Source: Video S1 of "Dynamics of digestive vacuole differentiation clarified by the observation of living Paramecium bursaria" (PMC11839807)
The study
The authors stick living ciliates to slides and coverslips coated with Cell-Tak, a mussel adhesive protein, so that one cell can be watched for a long time without fixation. They use this to follow digestive vacuoles (DVs), the membrane compartments that enclose ingested food.

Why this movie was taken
It follows DVs in one live alga-free P. bursaria (strain Yad1w, symbiotic Chlorella removed). Cells were fed for 1.5 min with heat-treated yeast stained with Congo Red, then washed. The dye reports pH: blue at pH 3 or lower, violet at 4, purplish-red at 5, red at 6-7. Single-panel colour differential interference contrast (DIC) movie. The related figure uses frames from about 2.5 h after mixing; the movie's exact start, frame interval and playback speed are not stated. No clock or scale bar is visible. The paper says the glowing structures in these cells are crystals; its figure also labels a macronucleus and a cytopharynx.

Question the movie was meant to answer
What happens to the yeast-containing DVs and their contents in a living cell at this late stage?

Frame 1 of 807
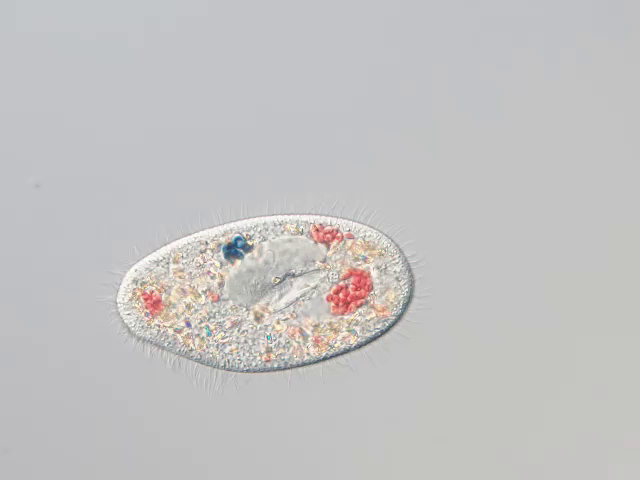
This alga-free Paramecium bursaria is processing a single yeast meal in several separate digestive vacuoles (DVs), and they are not all in the same chemical state. Paramecium sweeps particles into the cytopharynx, where membrane pinches off around them. From other work in Paramecium, acidosomes then fuse with the young DV and acidify it, lysosomes deliver hydrolases as pH rises again, and residue leaves through the cytoproct while membrane is recycled.

Here a small group of yeast beside the smooth, oval macronucleus carries Congo Red in its acid form (pH 3 or lower). The largest yeast cluster, near one cell end, and smaller clusters elsewhere report about pH 6-7. Because feeding lasted only 1.5 min, the DVs probably have similar ages, so this contrast suggests asynchronous maturation. One frame cannot tell whether the near-neutral DVs have passed through acidification or never acidified strongly.

Many yeast still have distinct outlines, so the walls at least persist. The cytopharynx lies beside the macronucleus, and refractile crystals crowd the cytoplasm. The smooth cell margin and extended cilia suggest that the cell tolerates the adhesive. The movie can now test whether individual DVs change pH, break up, fuse or expel their contents.

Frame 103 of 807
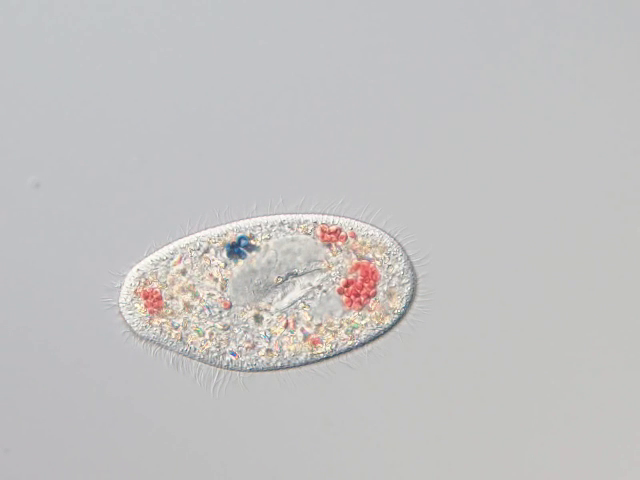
The DVs keep their separate chemical states while the cytoplasm around them moves. The yeast beside the macronucleus stay in the dye's acid form (pH 3 or lower) and the other clusters still report about pH 6-7, so no DV visibly changes pH. Holding such a low pH probably requires a sealed membrane and continued proton pumping.

The large yeast cluster shifts slightly toward the nearby cell end and becomes more compact in outline, while its yeast stay together; rolling or rearrangement could explain this without digestion. A small stained body near the macronucleus also shifts, and crystals along the opposite side of the cell change places. The macronucleus and cytopharynx barely move relative to the cell margin, so this is internal transport, probably cyclosis, which other work in P. bursaria found to be microtubule-based rather than actin-based (PMC2131778). Most cilia along the margin hold nearly the same pose, so little ciliary thrust acts on the cell for now. The crystals' changing tints probably reflect their orientation in DIC, not pH. No DV fusion or expulsion is visible yet.

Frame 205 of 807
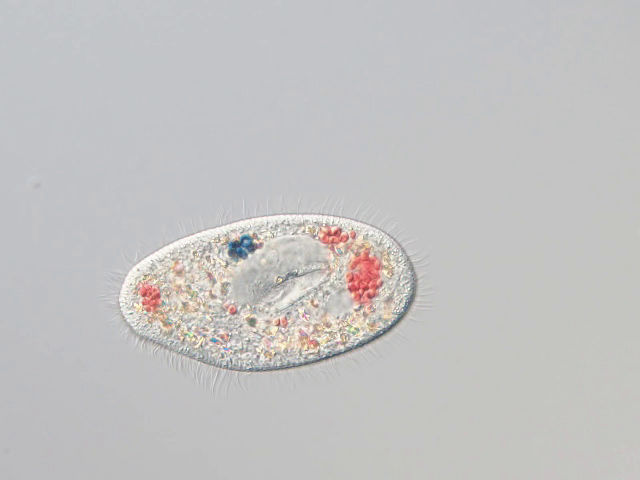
The DVs still hold their separate pH values, while slow internal movement rearranges them and their contents. The acidic yeast slide slightly along the macronuclear edge and spread so that more of them can be told apart, yet they stay at pH 3 or lower. Their changed arrangement therefore does not signal the next digestive step.

The large near-neutral cluster gradually lengthens across the cell and sits closer to the cell end, with its yeast still bunched and individually rounded. This weakens any reading of its earlier compact outline as digestion or shrinkage; probably the DV is rolling or its deformable membrane is being reshaped by flow. A clear area beside it moves the same way and could be a fluid-filled vacuole or part of the same DV.

Below the cytopharynx, a pair of near-neutral yeast becomes distinct, probably by drifting into focus, and crystals have moved out of one nearby patch of cytoplasm. The macronucleus stays put, consistent with continuing local streaming. No fusion or expulsion is visible.

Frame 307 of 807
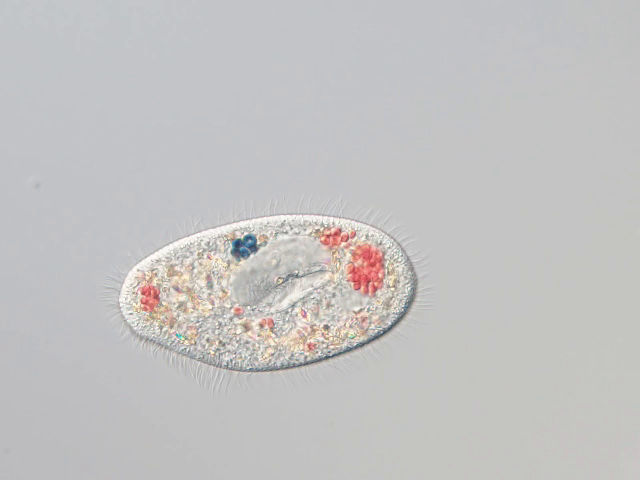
The DVs keep their pH values, and the large near-neutral DV shows that its elongation was reversible. Its yeast gather into a shorter, broader group and shift along the cell end toward the smaller near-neutral cluster, but a gap remains, so the two have not fused. Individual yeast stay rounded and stained. This supports passive reshaping or rolling over digestive shrinkage. The clear area stays on the cluster's trailing side, which fits a shared vacuole but does not prove one.

The acidic yeast also draw closer together and slide slightly along the macronucleus while remaining at pH 3 or lower. Below the cytopharynx, the near-neutral pair and a single yeast move toward each other, and crystals thin out of the cytoplasm farther toward the opposite end. These opposing movements do not fit one whole-cell circulation; probably local streams carry the cargo around the fixed macronucleus. No pH change or expulsion is visible.

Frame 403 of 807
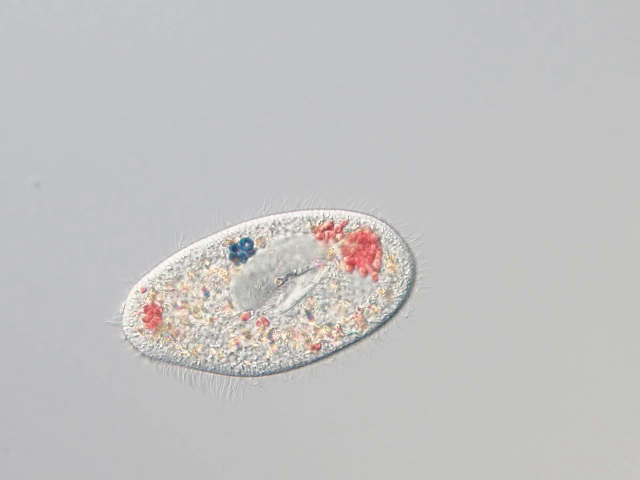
The whole cell now begins to pivot as its cilia start to move, while its DVs keep their pH states. Cilia along the margin held nearly the same pose until about frame 363, then change pose from frame to frame as the cell ends, macronucleus and cytopharynx begin to turn together, by about eight degrees. This is whole-cell movement, not streaming; probably renewed ciliary beating pulls against an adhesive contact that gives a little.

Streaming continues inside the turning cell. The large near-neutral DV travels farther than the rotation explains, along the cell end toward the smaller cluster. Its leading yeast bunch broadly while the rear ones taper off beside the clear area, ending in one yeast that protrudes beyond the rest. The gap to the smaller cluster narrows without any visible fusion. The smaller cluster and the acidic yeast mostly just turn with the cell, the latter staying at pH 3 or lower.

Below the cytopharynx, the single yeast and the pair draw closer still, but remain separate. One more near-neutral yeast becomes distinct near the opposite cell end; it probably drifted into focus, since no cluster is seen releasing it.

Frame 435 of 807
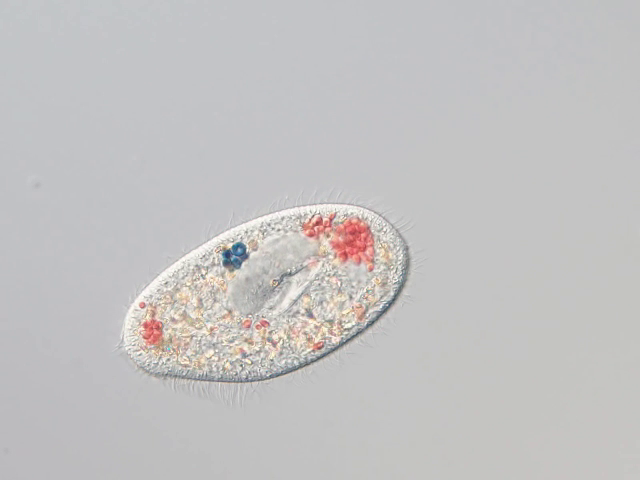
The cell keeps pivoting gradually in the same direction on its attachment, by about seven degrees, carrying its interior around with it. Both cell ends, the macronucleus and the cytopharynx turn together without visible shortening of the cell, and the marginal cilia keep changing pose. A sustained ciliary push is therefore the probable cause, slowly deforming or peeling an adhesive contact; the contact itself is not visible.

The turn accounts for most of the DV displacement. The large near-neutral cluster and the smaller one beside it swing around together, leaving little change in the narrow gap between them. Proximity alone has therefore not led to visible fusion. At the large DV's trailing end, beside the clear area, the last yeast still touches the bunch but hangs on only by a narrow row. The DV may be drawing out a small bud there.

The acidic yeast spread slightly and several rounded outlines separate, but they stay at pH 3 or lower. Below the cytopharynx, the single yeast edges closer to the pair without joining it, while nearby crystals rearrange, so local streaming continues. No DV visibly changes pH or expels its contents.

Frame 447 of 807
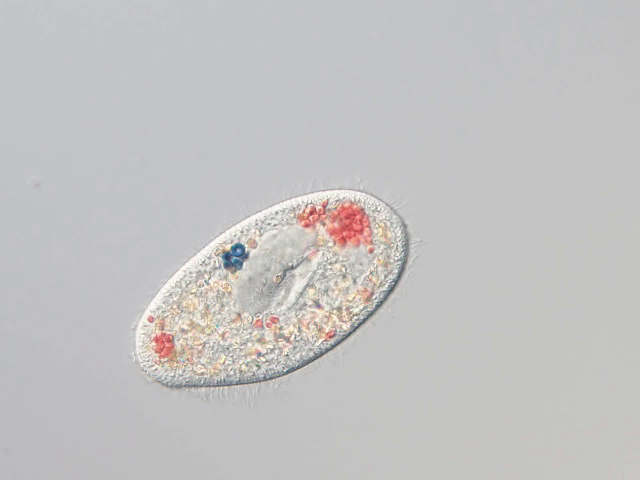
The cell turns faster the same way, about eight degrees, as a nearly rigid body, and its pivot can now be placed more closely. The acidic yeast and the neighbouring macronuclear edge hardly shift, while DVs near both cell ends swing in opposite directions. The pivot therefore lies off-centre, near the acidic yeast. The cell is probably held mainly by one local Cell-Tak contact there, with the moving cilia supplying the torque. The cell does not visibly shorten, which argues against contraction.

Streaming adds little over this short interval. The large and smaller near-neutral DVs turn together, still with a narrow gap between them, and the single yeast below the cytopharynx stays apart from the pair. At the large DV's trailing end the last yeast still touches the bunch, but its contact narrows, as it would if a small bud were being pulled off; the membrane itself cannot be seen. The acidic yeast remain at pH 3 or lower while the cell turns, so the movement has not visibly disturbed that DV's acidity.

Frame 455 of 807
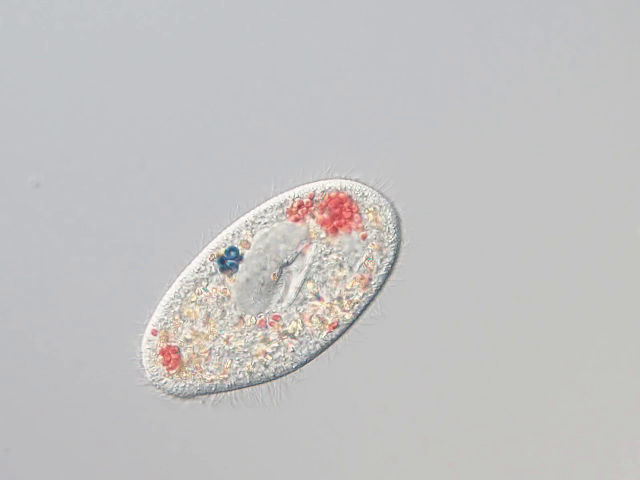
The large near-neutral DV appears to let go of a single yeast. The last yeast of its trailing row, which was still touching the bunch, now lies a short distance behind it, at the margin of the clear area, and keeps its near-neutral stain. This could be a small bud pinched off the DV. It could also be a yeast displaced within one DV, if the clear area is that DV's fluid, or one whose link has left focus; the membrane cannot be traced.

Meanwhile the cell is still turning the same way as one nearly rigid unit, by about seven degrees, without shortening. The yeast just below the cytopharynx barely move, whereas the acidic DV now swings with the adjacent macronuclear edge. The pivot for this turn therefore lies near those yeast, close to the cell's middle, so it has moved from beside the acidic DV. A broad Cell-Tak contact that peels or slides under ciliary thrust would do this, but the contact itself is not visible.

The large and smaller near-neutral DVs keep their spacing, and the single yeast below the cytopharynx stays apart from the pair. The acidic DV remains at pH 3 or lower, and nothing leaves the cell.

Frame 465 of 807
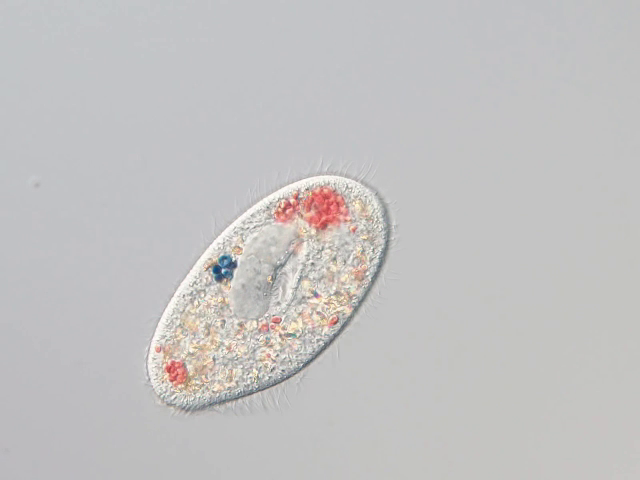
The cell turns about another seven degrees the same way, still as a nearly rigid body. DVs at its two ends keep the same separation, so the cell has not shortened. The near-neutral pair just below the cytopharynx barely moves, but the single yeast beside it now shifts more than before. The pivot has therefore moved toward the oral-side margin, which favours a contact that slides or peels over one fixed Cell-Tak point. Ciliary thrust remains the probable source of torque: the marginal cilia change pose between frames, though individual strokes cannot be followed.

The acidic yeast show as a compact group of rounded cells, and fine striations, probably oral cilia, stand out beside the cytopharynx. Because both change together, a slight roll or focus shift explains this better than digestion. The yeast behind the large near-neutral DV stays separate from it. The acidic DV stays at pH 3 or lower and the large and smaller near-neutral DVs keep their gap, so the turn has not visibly advanced digestion.

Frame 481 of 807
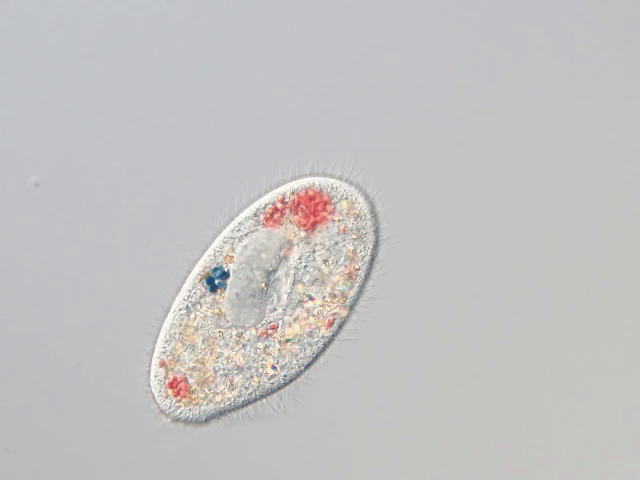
The turn is slowing: the cell swings about five degrees the same way, but over more frames than each of the last two seven-degree turns. The large near-neutral DV moves sideways and the cluster at the opposite end moves lengthwise, while the separation between them stays constant, so the cell again turns without shortening. The pair below the cytopharynx now shifts noticeably, and the least movement is near the single yeast at the oral-side margin. The pivot thus keeps moving toward that margin. The Cell-Tak hold probably slips or stretches, letting the cell slide as it turns. Slowing could mean rising adhesive resistance or weaker ciliary torque.

The acidic yeast spread into a looser rosette yet stay at pH 3 or lower. Striations beside the cytopharynx become less distinct while macronuclear granules show more clearly, so a slight roll or focus shift probably contributes. The yeast that came away from the large near-neutral DV stays behind it, beside the clear area. The large and smaller near-neutral DVs keep their gap, and none fuses or expels contents.

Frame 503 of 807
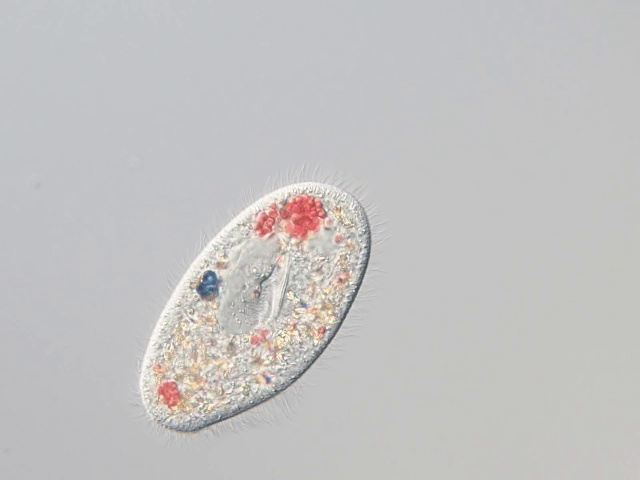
The cell has almost stopped turning and now slides slowly without visible deformation, as its cilia quieten. DVs at both cell ends, the acidic DV and the yeast below the cytopharynx all move by nearly the same small distance in the same direction, leaving no clear pivot. This supports the slipping or stretching Cell-Tak hold proposed earlier. The marginal cilia stand out more sharply and change pose less from frame to frame, so the twisting force has probably faded.

The yeast that left the large near-neutral DV now sits across the clear area from it, about a twentieth of the cell's length away. It could still be inside that DV if the clear area is the DV's fluid. Below the cytopharynx, the single yeast closes on the pair to form one small group. Yeast at the large DV's other edge nearly reach the smaller cluster, but the two remain distinguishable.

The cytopharynx and its striations sharpen, and fine granules appear over the macronucleus as the acidic rosette resolves into fewer, overlapping yeast. A changed focal plane or slight roll explains these changes better than loss of yeast by digestion. The acidic yeast stay at pH 3 or lower, and no fusion or expulsion is visible.

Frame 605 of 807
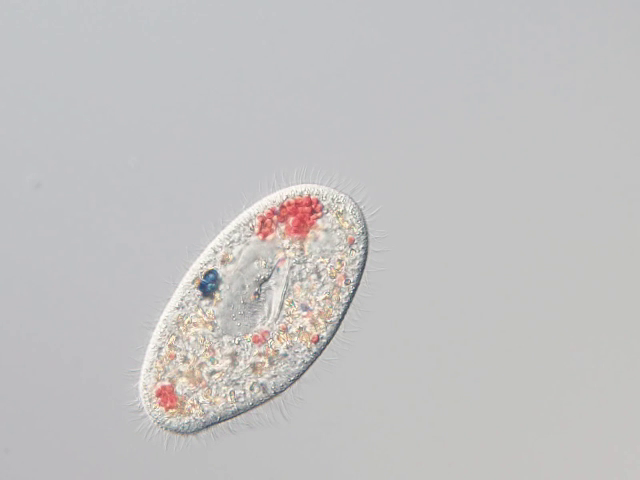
The cell has stopped turning, and internal transport is again the main motion. The macronucleus, cytopharynx and opposite-end DV hold position, and the marginal cilia settle back to nearly steady poses. Stillness therefore probably reflects little ciliary thrust rather than strong thrust balanced by Cell-Tak.

Streaming sorts the cargo. The yeast that left the large near-neutral DV moves on toward the oral-side margin and now lies in granular cytoplasm beyond the clear area, about a tenth of the cell's length from the bunch, so it is more plausibly in a compartment of its own. A lone yeast on the opposite flank moves away from the far cell end, and the acidic DV slides slightly along the macronucleus the same way.

Within the large DV, yeast rearrange from a rounded bunch into a broader, uneven one that reaches the smaller cluster. Their edges appear to touch, but an indentation still separates them. They may be two DVs pressed together; yeast outlines alone cannot show whether membranes have joined. The clear area persists beside the large DV.

The acidic yeast blur and pale, then return as distinct cells at pH 3 or lower. Surface ciliary rows sharpen during that dip, so a focus change explains it better than transient neutralization. No expulsion is visible.

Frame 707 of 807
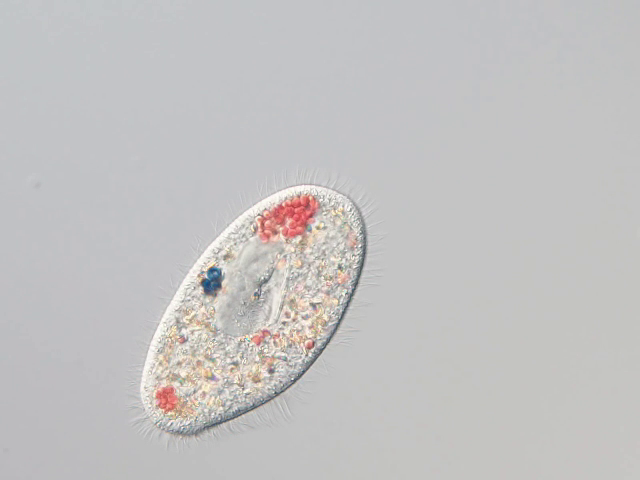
The near-neutral DVs at the cell end press together further while the cell holds still. Yeast from the larger DV shift gradually toward the smaller cluster and close most of the indentation between them, forming a nearly continuous mass of still-rounded yeast. This makes fusion more plausible than before, but tight packing or overlap in depth would look the same, because the DV membranes cannot be traced. The clear area beside the large DV becomes hard to distinguish from granular cytoplasm. This weakens the shared-vacuole idea, although it may have left focus.

The yeast that left the large DV stays near the oral-side margin and then fades to a blurred stain, probably by sinking out of focus; no discharge at the surface is seen. Lone yeast drift slowly in opposite directions along the two cell sides, and another draws near the small yeast group below the cytopharynx. The opposing side streams resemble cyclosis. The separated yeast went with that loop, while the large DV moved against it, so uneven local flow may have helped pull the two apart.

The acidic yeast resolve into a small rosette, sliding a little farther along the macronucleus toward the large DV's end, and remain at pH 3 or lower. No expulsion is visible.

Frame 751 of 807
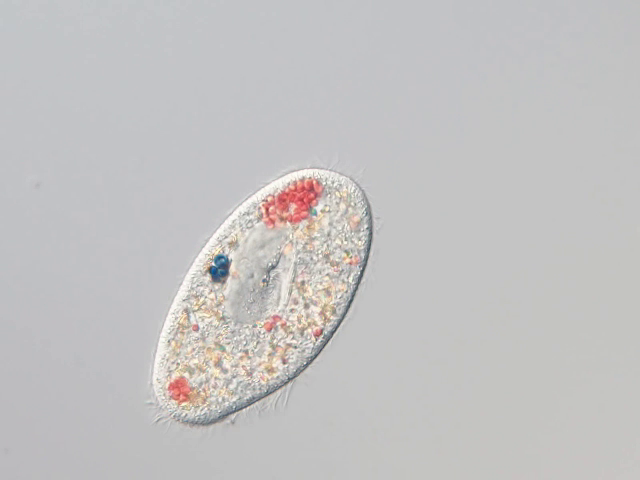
The cilia start beating abruptly and the cell breaks its hold: after staying almost fixed for most of the interval, it slips lengthwise by several percent of its body length, toward the end holding the large DV, and turns only a few degrees. Until then the marginal cilia were sharp and kept nearly the same pose. At about frame 748 they lose that pattern, flatten and change from frame to frame, just as the cell moves. Renewed ciliary thrust is therefore the probable cause, against an adhesive contact that gave way. The leading end is the broad one, probably the posterior, and cilia near the oral side lean the other way, so the beat may be reversed. In other Paramecium work, calcium-triggered reversal drives backward swimming (PMC8208649); nothing here reports calcium. DVs at opposite ends keep their separation, so the body neither shortens nor visibly stretches.

Digestive state rides through the slip unchanged. The acidic rosette keeps its place beside the macronucleus at pH 3 or lower, and the near-neutral yeast at the leading end remain one nearly continuous, rounded mass whose membranes still cannot be traced. Streaming only slightly rearranges crystals and the yeast below the cytopharynx. No expulsion is visible.

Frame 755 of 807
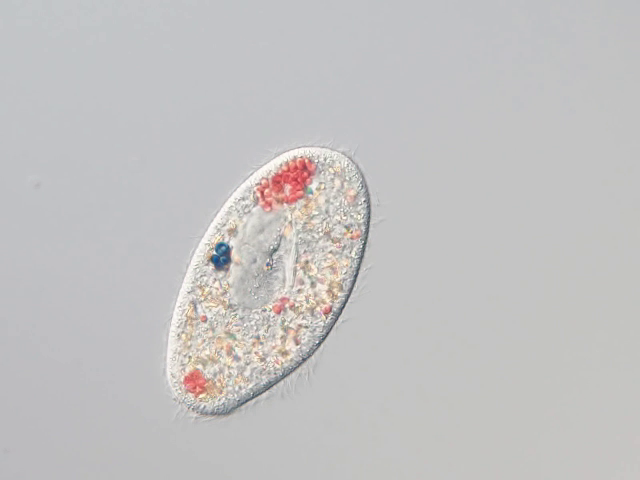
The cell keeps slipping and now also swings round by about six or seven degrees, with its cilia still beating. It moves farther at the start than later, so adhesive bonds may be resisting again, or the thrust may be turning from a straight push into a twist. The cell still advances toward the end holding the large near-neutral DV. Yeast near the oral-side margin travel farther than the acidic DV on the opposite side, so the cell follows an arc centred outside its body. This turn therefore has no fixed pivot under the cell, unlike the earlier one. Probably most of the Cell-Tak hold has slipped, or a stretched strand restrains that flank, while thrust is uneven across the cell. In other Paramecium work, the avoiding reaction also backs the cell up and then turns it (PMC8208649), but that match is a guess here.

DVs at the two ends keep their separation, so the body does not shorten. The acidic rosette stays at pH 3 or lower, and the near-neutral yeast remain packed and rounded. Little streaming shows beyond the turn, and no expulsion is visible.

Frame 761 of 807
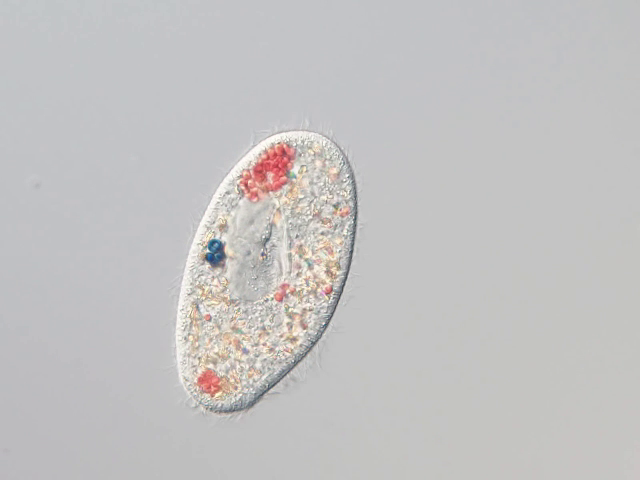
The cell now swings about a point inside its own body, which fits a residual Cell-Tak hold on the flank opposite the oral side. It turns about nine degrees the same way as before. The acidic DV and the lone yeast farther along that flank barely move, while both cell ends and the oral-side margin sweep around. Ciliary thrust toward the end holding the large DV would act to one side of this hold and produce this torque. That favours the restrained flank I proposed over loss of most adhesion.

The turn comes in roughly equal increments while the marginal cilia keep changing pose, so I now give less weight to sudden bond rupture. At this scale viscous drag stops coasting, so sustained turning probably needs continued ciliary work. The cytopharynx stays in view, so the cell is not spiralling as free swimmers do.

The DVs at the two ends keep their separation. The acidic DV stays at pH 3 or lower, the near-neutral mass remains packed, and no expulsion is visible.

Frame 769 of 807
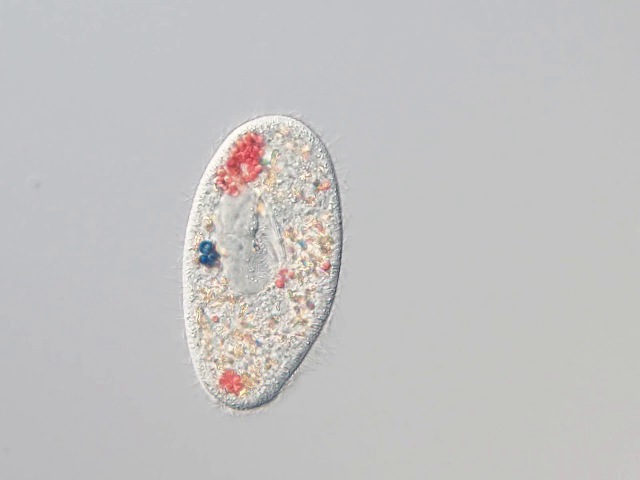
The cell keeps turning the same way, by about 13 degrees, around a hold that now seems firm. The acidic DV and the lone yeast farther along the flank opposite the oral side shift only slightly, in opposite directions, which places the pivot between them. Yeast near the oral-side margin sweep farthest toward the end holding the large DV. The pivot therefore lies where the previous turn put it, which strengthens the case for one residual Cell-Tak contact on that flank, with ciliary thrust acting beside it. The turning rate is about the same as before, so the contact is probably swivelling rather than peeling. Pure adhesive recoil, which should fade, becomes less likely.

DVs at the two ends keep the same separation, so the cell does not contract. The yeast and macronucleus turn together, and changing crystal tints mostly fit their new orientation in DIC, so little streaming can be separated from the turn. The acidic yeast remain at pH 3 or lower, the near-neutral mass stays packed, and no expulsion is visible.

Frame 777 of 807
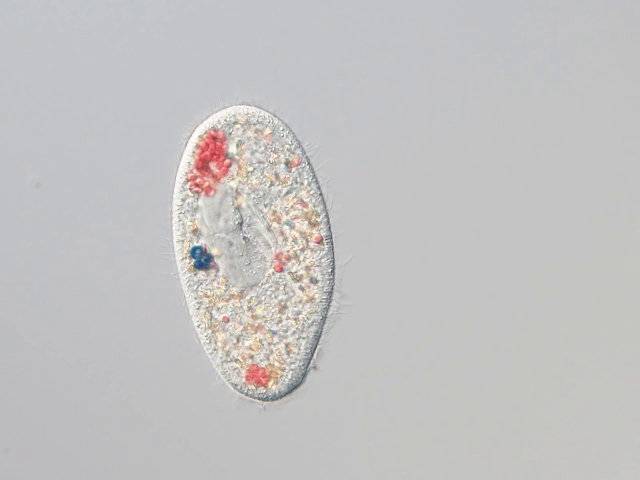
The cell goes on swivelling the same way, by about 15 degrees, slightly more than in the previous interval. Every DV fits one rotation about a point just inside the flank opposite the oral side, still between the acidic DV and the lone yeast. These two move only slightly, in opposite senses, while the yeast at the oral-side margin sweep toward the end holding the large DV. An elastic tether should resist more as it twists, yet the turn shows no slowing. The residual Cell-Tak hold is therefore probably a small patch that slips or pivots freely, perhaps on a few attached cilia, while the other cilia supply steady torque.

The cytoplasm turns with the cortex, because even the small yeast group below the cytopharynx follows the same rotation; any streaming is too slow to separate over this interval. The end DVs keep their separation, so the cell does not contract. The acidic yeast remain at pH 3 or lower, and the packed near-neutral yeast stay rounded. No expulsion is visible.

